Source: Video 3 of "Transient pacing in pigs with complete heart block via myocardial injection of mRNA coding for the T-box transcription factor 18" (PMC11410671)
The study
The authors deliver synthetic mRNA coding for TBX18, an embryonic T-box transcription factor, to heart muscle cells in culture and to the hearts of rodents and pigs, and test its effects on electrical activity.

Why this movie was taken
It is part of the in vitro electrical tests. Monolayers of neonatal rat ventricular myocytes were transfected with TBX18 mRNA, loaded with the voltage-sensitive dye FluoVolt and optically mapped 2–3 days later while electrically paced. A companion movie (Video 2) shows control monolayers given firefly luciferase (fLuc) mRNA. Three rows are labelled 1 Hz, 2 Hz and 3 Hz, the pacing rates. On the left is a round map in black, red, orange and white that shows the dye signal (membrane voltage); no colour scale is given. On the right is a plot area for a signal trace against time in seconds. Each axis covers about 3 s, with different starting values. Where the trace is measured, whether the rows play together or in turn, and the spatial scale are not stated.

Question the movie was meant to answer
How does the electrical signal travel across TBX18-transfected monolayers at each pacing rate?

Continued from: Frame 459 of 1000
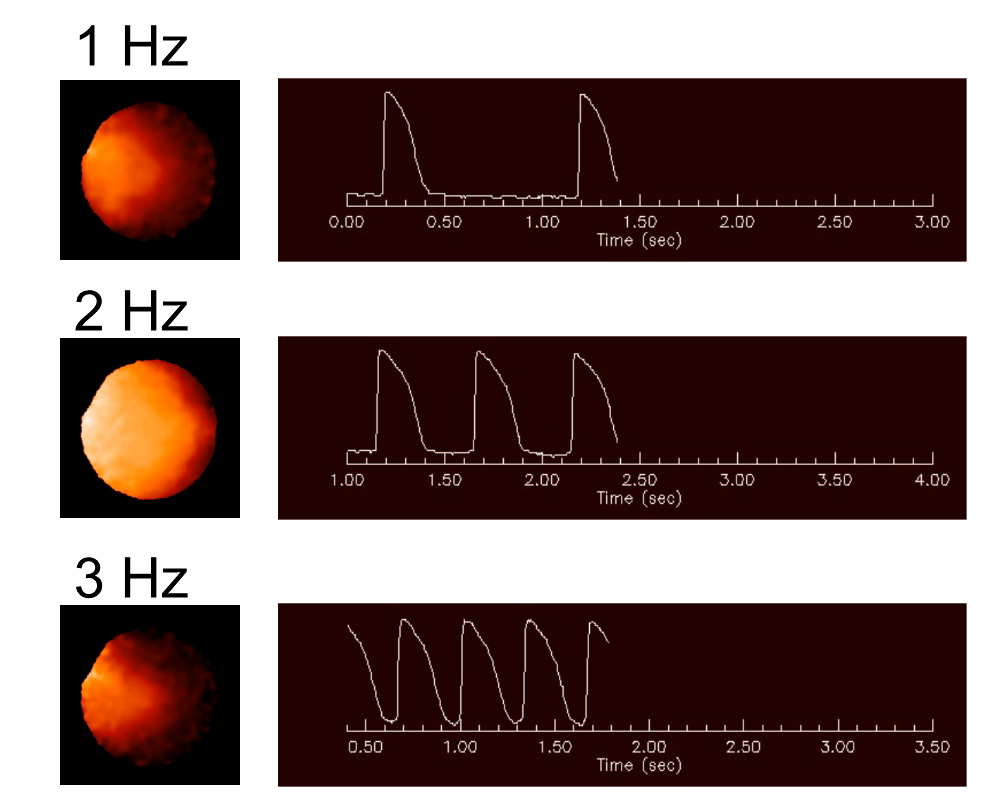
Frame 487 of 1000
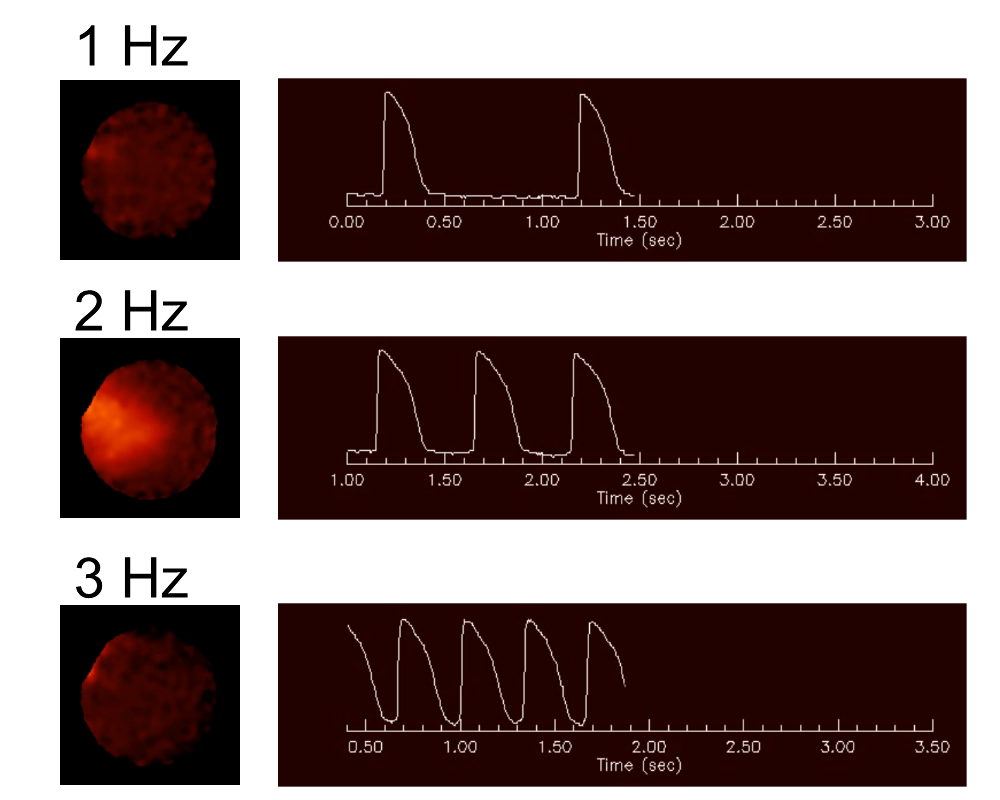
Potassium currents complete repolarization in the 1 and 3 Hz sheets while the 2 Hz sheet begins broad recovery, all within about 0.09 s on the trace clocks. At 1 and 3 Hz, the remaining FluoVolt signal shrinks to a small focus on the far margin, tightest and most persistent at 3 Hz, and then nearly disappears. Late activation, together with longer action potentials along the central axis, explains the larger wedge. The focus itself is less certain: its signal stays a little above its neighbours even when the 1 Hz sheet is at rest, so distortion from the dish edge or contraction is at least as likely as a truly longer action potential.

The 2 Hz myocytes recover from the pacing side inward, with the flanks ahead of the central axis, leaving a fading wedge in the far half. This repeats its previous recovery pattern, so the gradient is stable from beat to beat. No recovered cells re-excite.

The 3 Hz trace remains well above baseline when almost every mapped cell is at rest. Unless it samples the tiny late focus, this weakens my late-site explanation in favour of a timing offset.

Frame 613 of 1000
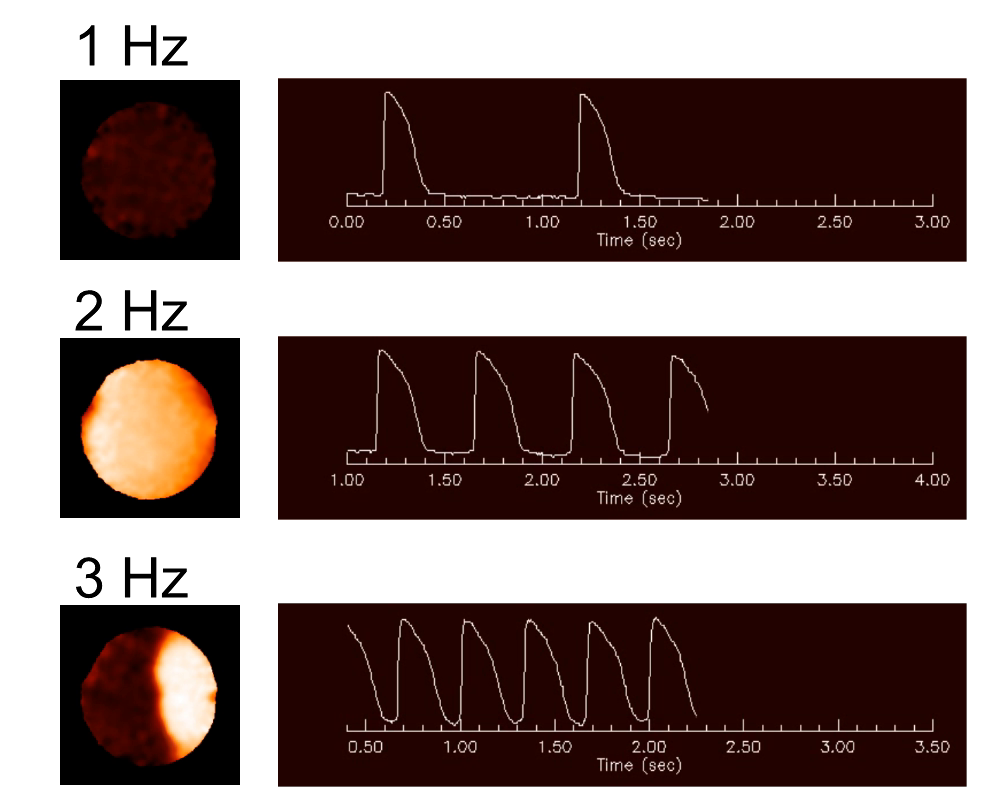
The 3 Hz myocytes conduct a full beat, recover and launch the next, while the 2 Hz sheet rests and then fires its fourth traced beat. In these 0.38 s each wave starts at the same margin and crosses without block. The five complete 3 Hz trace peaks so far stay nearly equal in height, giving no sign of alternans, so sodium-channel recovery and calcium cycling seem to keep pace.

When the 2 and 3 Hz fronts have each covered just over half the sheet, about 0.06 s later the 2 Hz cells have essentially all fired, but some 3 Hz cells on the far margin have not. From half-activated to nearly complete takes about 0.056 s at 2 Hz and 0.065 s at 3 Hz, so the slowing is modest here. The 3 Hz origin is also further repolarized at that point, which the longer crossing time explains, since action potentials last equally long at both rates.

The 1 Hz sheet remains at rest with no diastolic ramp. The 2 Hz trace fires while every mapped cell rests, and the 3 Hz trace stays high after nearly all cells recover, so a trace–map timing offset now fits better than a late recording site.

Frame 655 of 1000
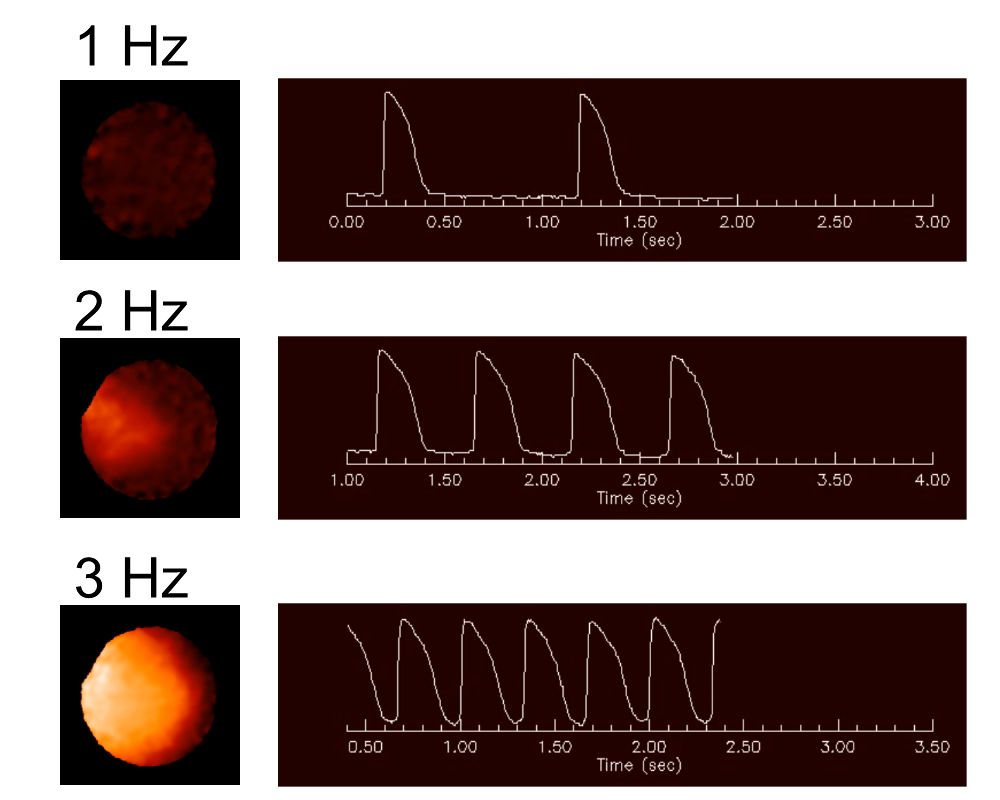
The 3 Hz myocytes finish conducting while the 2 Hz sheet repolarizes, in about 0.13 s by the trace clocks. The 3 Hz front crosses the final third of the sheet in roughly 0.05 s, close to the 2 Hz crossing I described earlier. Sodium-channel availability and coupling therefore hold up there. The rate effect lies mainly before that point: the middle third took about 0.045 s at 3 Hz against 0.035 s at 2 Hz. At both rates the last cells to fire are a small group on the same side of the far margin, pointing again to fixed tissue structure.

The 3 Hz origin begins repolarizing as those cells fire. At this matched stage it is no more than slightly ahead of the 2 Hz origin, consistent with equal action potential durations. The 2 Hz cells recover flanks first, leaving a fading wedge, without re-excitation.

The 3 Hz trace starts its sixth upstroke on schedule, again as far-margin cells fire, while the 2 Hz trace reaches baseline before the wedge does; no single timing offset fits both. The 1 Hz cells stay flat to nearly 2.0 s, with no diastolic ramp.

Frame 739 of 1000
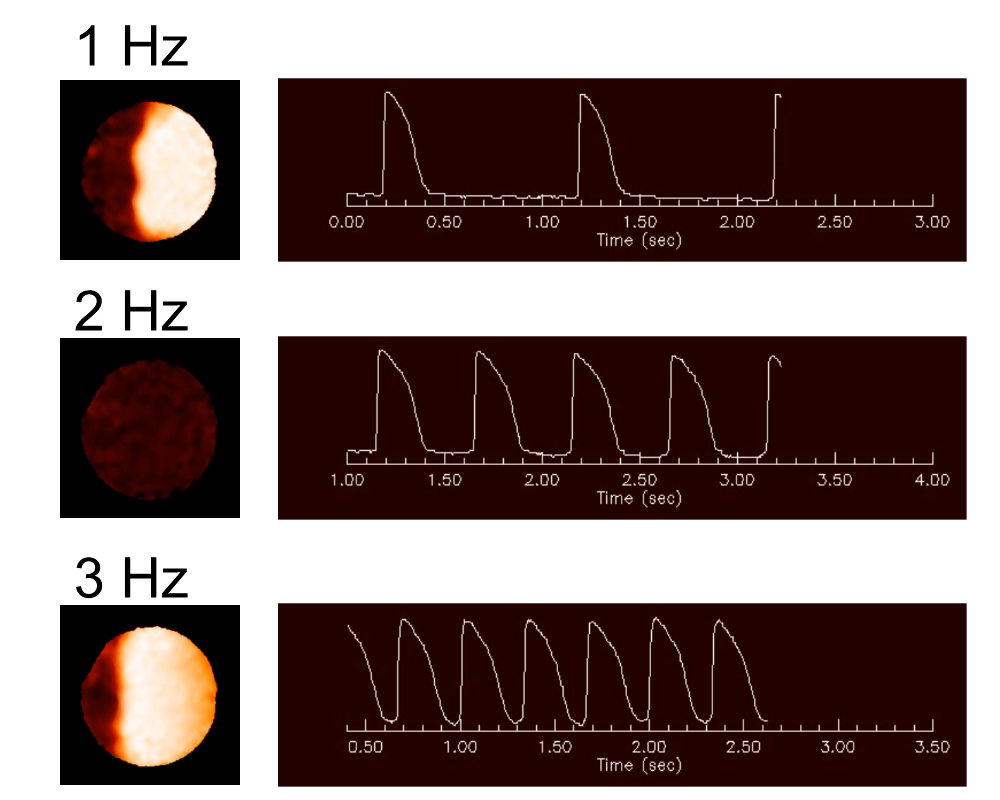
The 1 Hz myocytes capture their third stimulus while the 3 Hz sheet finishes repolarizing and launches its next wave, over about 0.25 s on the trace clocks. The 1 Hz upstroke comes 1.0 s after the last, again without a diastolic ramp, and trace and map agree.

At 1 Hz more than half the sheet fires within about 0.04 s. Near the pacing side, direct stimulus capture of a broad band probably adds to propagation. The 3 Hz front then crosses a further quarter or so in a similar time, close to its earlier pace in the far third, so sodium current and coupling support steady conduction.

At 3 Hz, the far-margin focus reaches near rest before the new wave starts, and these cells remain unfired at least 0.08 s later. Conduction delay thus adds to their recovery time.

The 2 Hz sheet completes recovery and rests, while its trace again fires out of phase.

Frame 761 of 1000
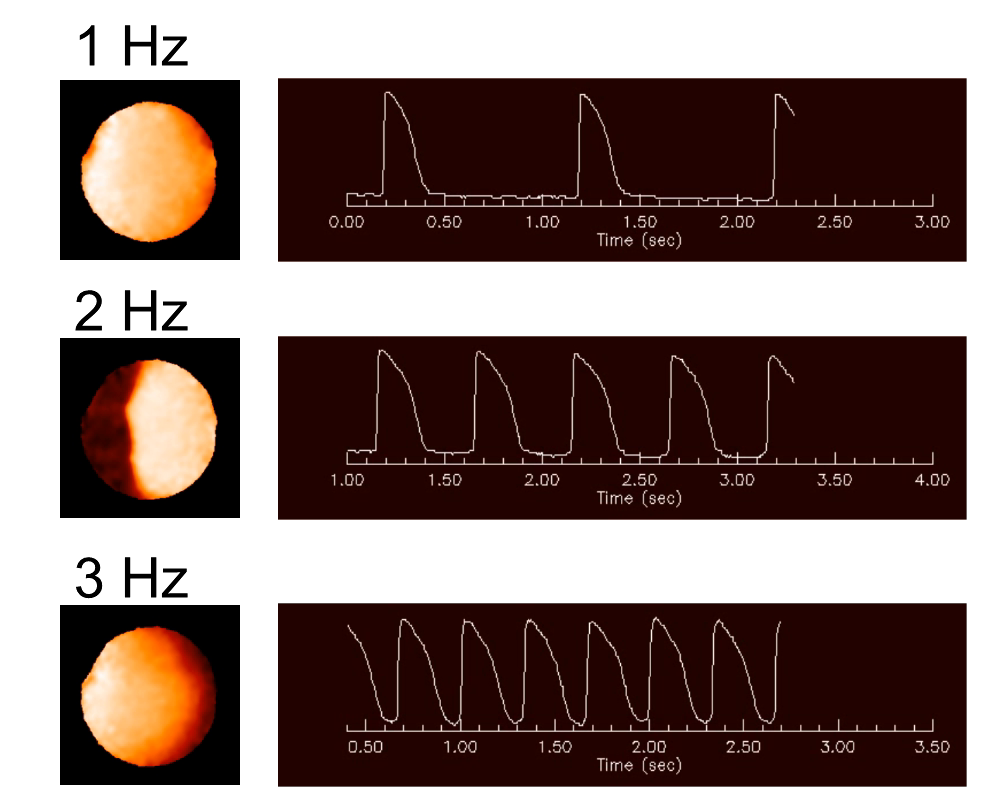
The 2 Hz myocytes capture a fresh stimulus while the 1 and 3 Hz sheets finish conducting, within about 0.07 s by the trace clocks. At 2 Hz a broad patch at the pacing margin depolarizes almost together, its signal still rising, which suggests direct capture of many cells. Propagation then takes over: the flanks join, and a continuous front has reached about 70% of the sheet some 0.045 s after the first cells fired.

The last quarter of the cells takes roughly 0.035 s to fire at 1 Hz and 0.04 s at 3 Hz, a small difference. The larger one lies earlier in the path: the middle third takes about 0.03 s at 1 Hz but 0.045 s at 3 Hz, so this beat also conducts more slowly at the faster rate, perhaps from incomplete sodium-channel recovery. As the last cells fire, the 3 Hz origin has clearly repolarized further than the 1 Hz origin. The 3 Hz sheet took about 0.10 s to cross against 0.076 s, and this longer crossing explains it, since durations match.

The 3 Hz trace again rises with the last cells; the 2 Hz trace repolarizes while its map activates.

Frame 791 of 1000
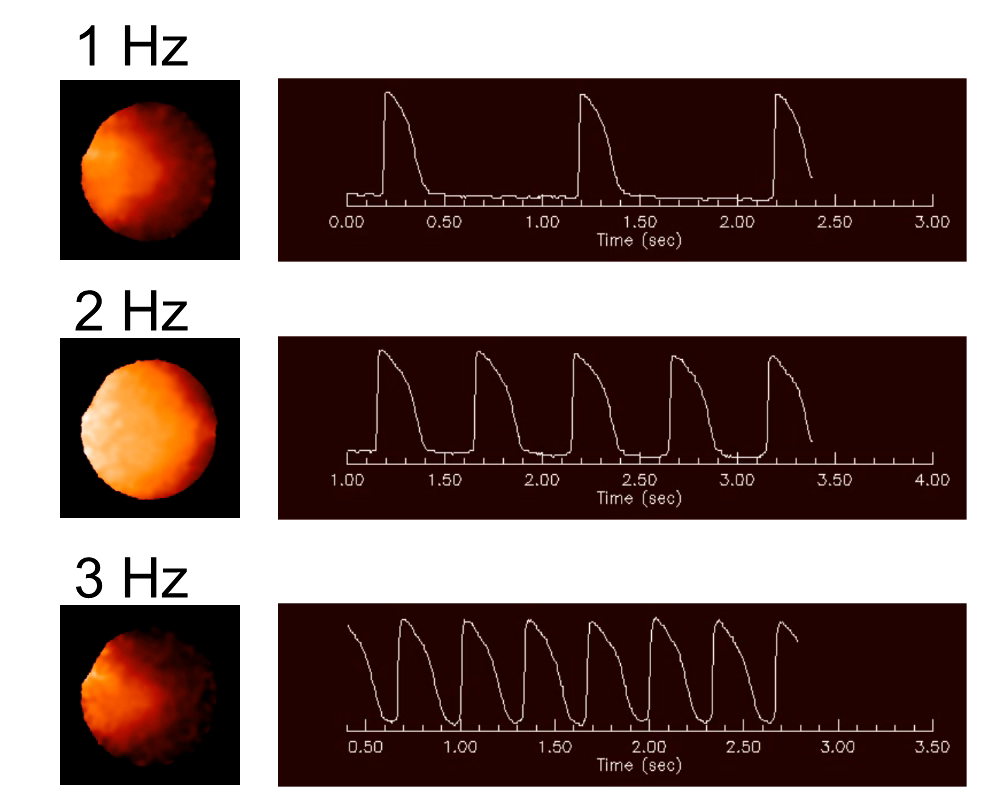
The 2 Hz myocytes complete excitation while the 1 and 3 Hz sheets repolarize, over about 0.09 s on the trace clocks. The 2 Hz front advances at a nearly steady pace through the last third, and nearly all of those cells have fired by about 0.04 s. The small group on the usual side of the far margin fires last, by about 0.06 s, as the origin dims. This beat-to-beat repetition fits fixed tissue structure, and the steady pace shows that sodium current and gap-junction coupling hold up.

The 3 Hz far-side cells now show weaker FluoVolt signal than the 1 Hz cells there. They fired about 0.015 s earlier on this beat, and the 3 Hz sheet as a whole about 0.025 s earlier, so earlier activation accounts for most of the difference. Half-amplitude durations are close to 0.15 s at both rates, which gives no sign of faster potassium-current dominance or reduced calcium current at 3 Hz. In both sheets the flanks again recover before the central axis, without re-excitation.

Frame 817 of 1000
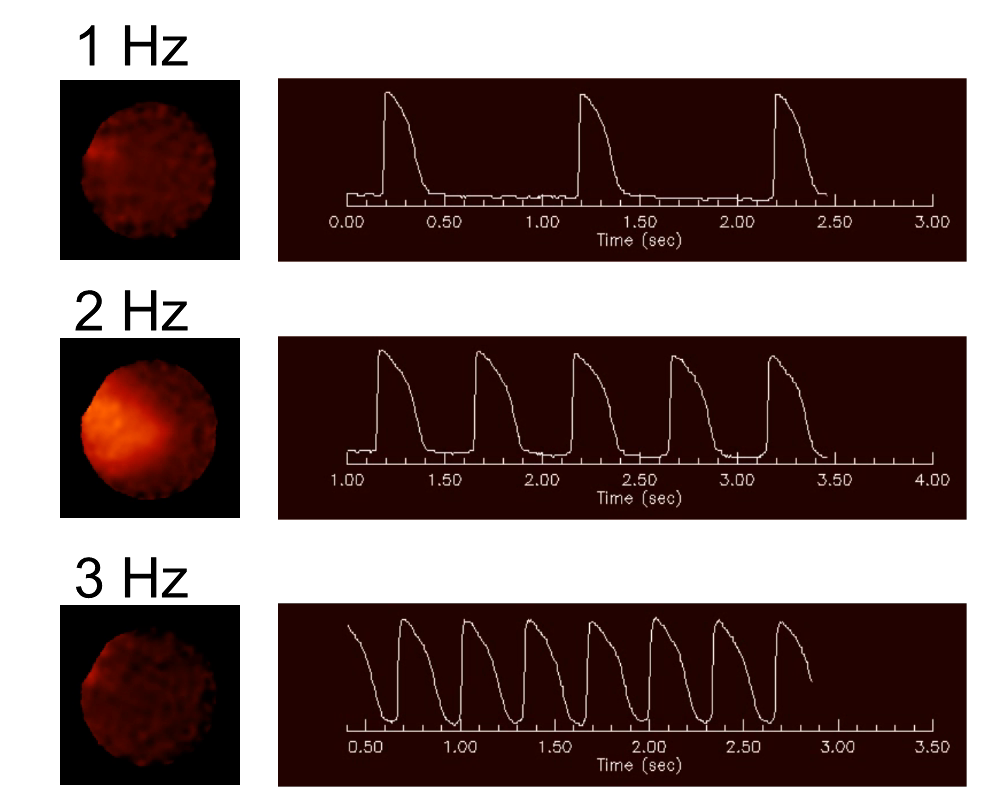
Repolarization dominates all three sheets, over about 0.08 s by the trace clocks. The 1 and 3 Hz myocytes go from a broad far-side wedge almost to rest, while the 2 Hz sheet goes from near-complete depolarization to a wedge pointing back toward the pacing side. Its flanks again recover before the central axis, and no recovered cell re-excites.

Most 3 Hz cells lead their 1 Hz counterparts in recovery by about 0.03 s, close to the 0.025 s by which they had fired earlier, so action potential duration hardly changes with rate. The small 3 Hz far-margin focus stays bright after its neighbours dim, and fades at about the same time as the last 1 Hz cells. Slower local repolarization, perhaps from weaker potassium current or weaker coupling to already rested neighbours, could sustain the focus, but a dish-edge or contraction artefact remains possible.

The 3 Hz trace is still only about halfway down, while the 2 Hz trace is already at baseline, so neither matches its map.

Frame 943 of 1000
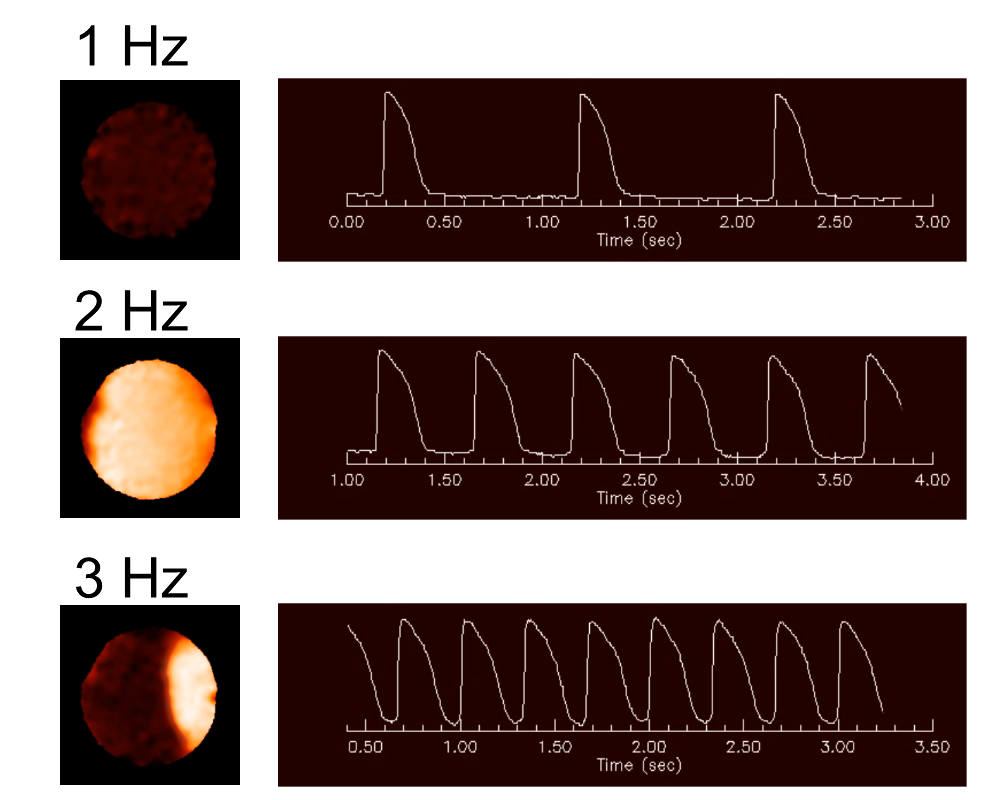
The 3 Hz myocytes conduct another full beat, recover and start the next, while the 2 Hz sheet goes from late repolarization through diastole to nearly complete excitation, in about 0.38 s by the trace clocks. Each new wave starts at the usual margin and spreads without block.

When the 2 and 3 Hz fronts stand just past midway, about 0.06 s later the 3 Hz sheet has the larger unfired strip at the far margin and the more repolarized origin. The same difference appeared on a beat about 1 s earlier, and the crossing takes about 0.10 s at 3 Hz against 0.085 s at 2 Hz on each beat, so the rate-dependent slowing is reproducible. Incomplete sodium-channel recovery remains a guess.

The 3 Hz far-margin focus again fades last, and its cells return to rest while the next front still covers only about a third of the sheet.

The 1 Hz cells stay at rest to about 2.85 s, without a diastolic ramp or spontaneous beat. The 2 Hz trace fires at least 0.06 s before any mapped cell, so its mismatch persists.

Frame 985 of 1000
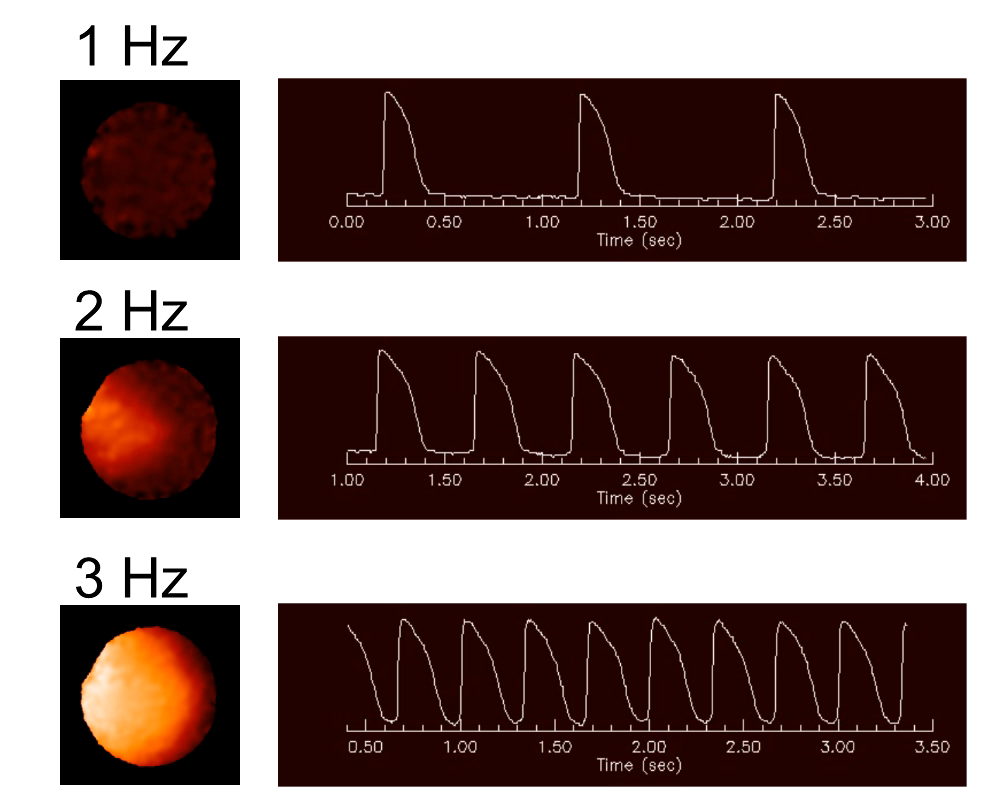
The 3 Hz myocytes conduct their last recorded beat to the far margin while the 2 Hz sheet repolarizes, over about 0.13 s by the trace clocks. The 3 Hz front moves from one-third to three-quarters of the way across in near-equal steps of roughly 13% of the sheet per 0.02 s. Sodium current and gap-junction coupling therefore sustain steady conduction. The slowing relative to lower rates is not even along the path: the middle third takes about 0.045 s here against 0.035 s at 2 Hz, while the far third takes 0.046 s against 0.043 s. The usual far-margin group fires last.

By then the 3 Hz origin is more repolarized than the 2 Hz origin was at the same stage, as the longer crossing time predicts. The 2 Hz flanks again recover first, leaving a fading wedge without re-excitation.

The traces total three, six and nine upstrokes at 1, 2 and 3 Hz, supporting one-to-one capture throughout. The 1 Hz cells stay flat to about 2.95 s, so TBX18-driven automaticity is not evident here. Whether TBX18 changed conduction speed still depends on the fLuc control.

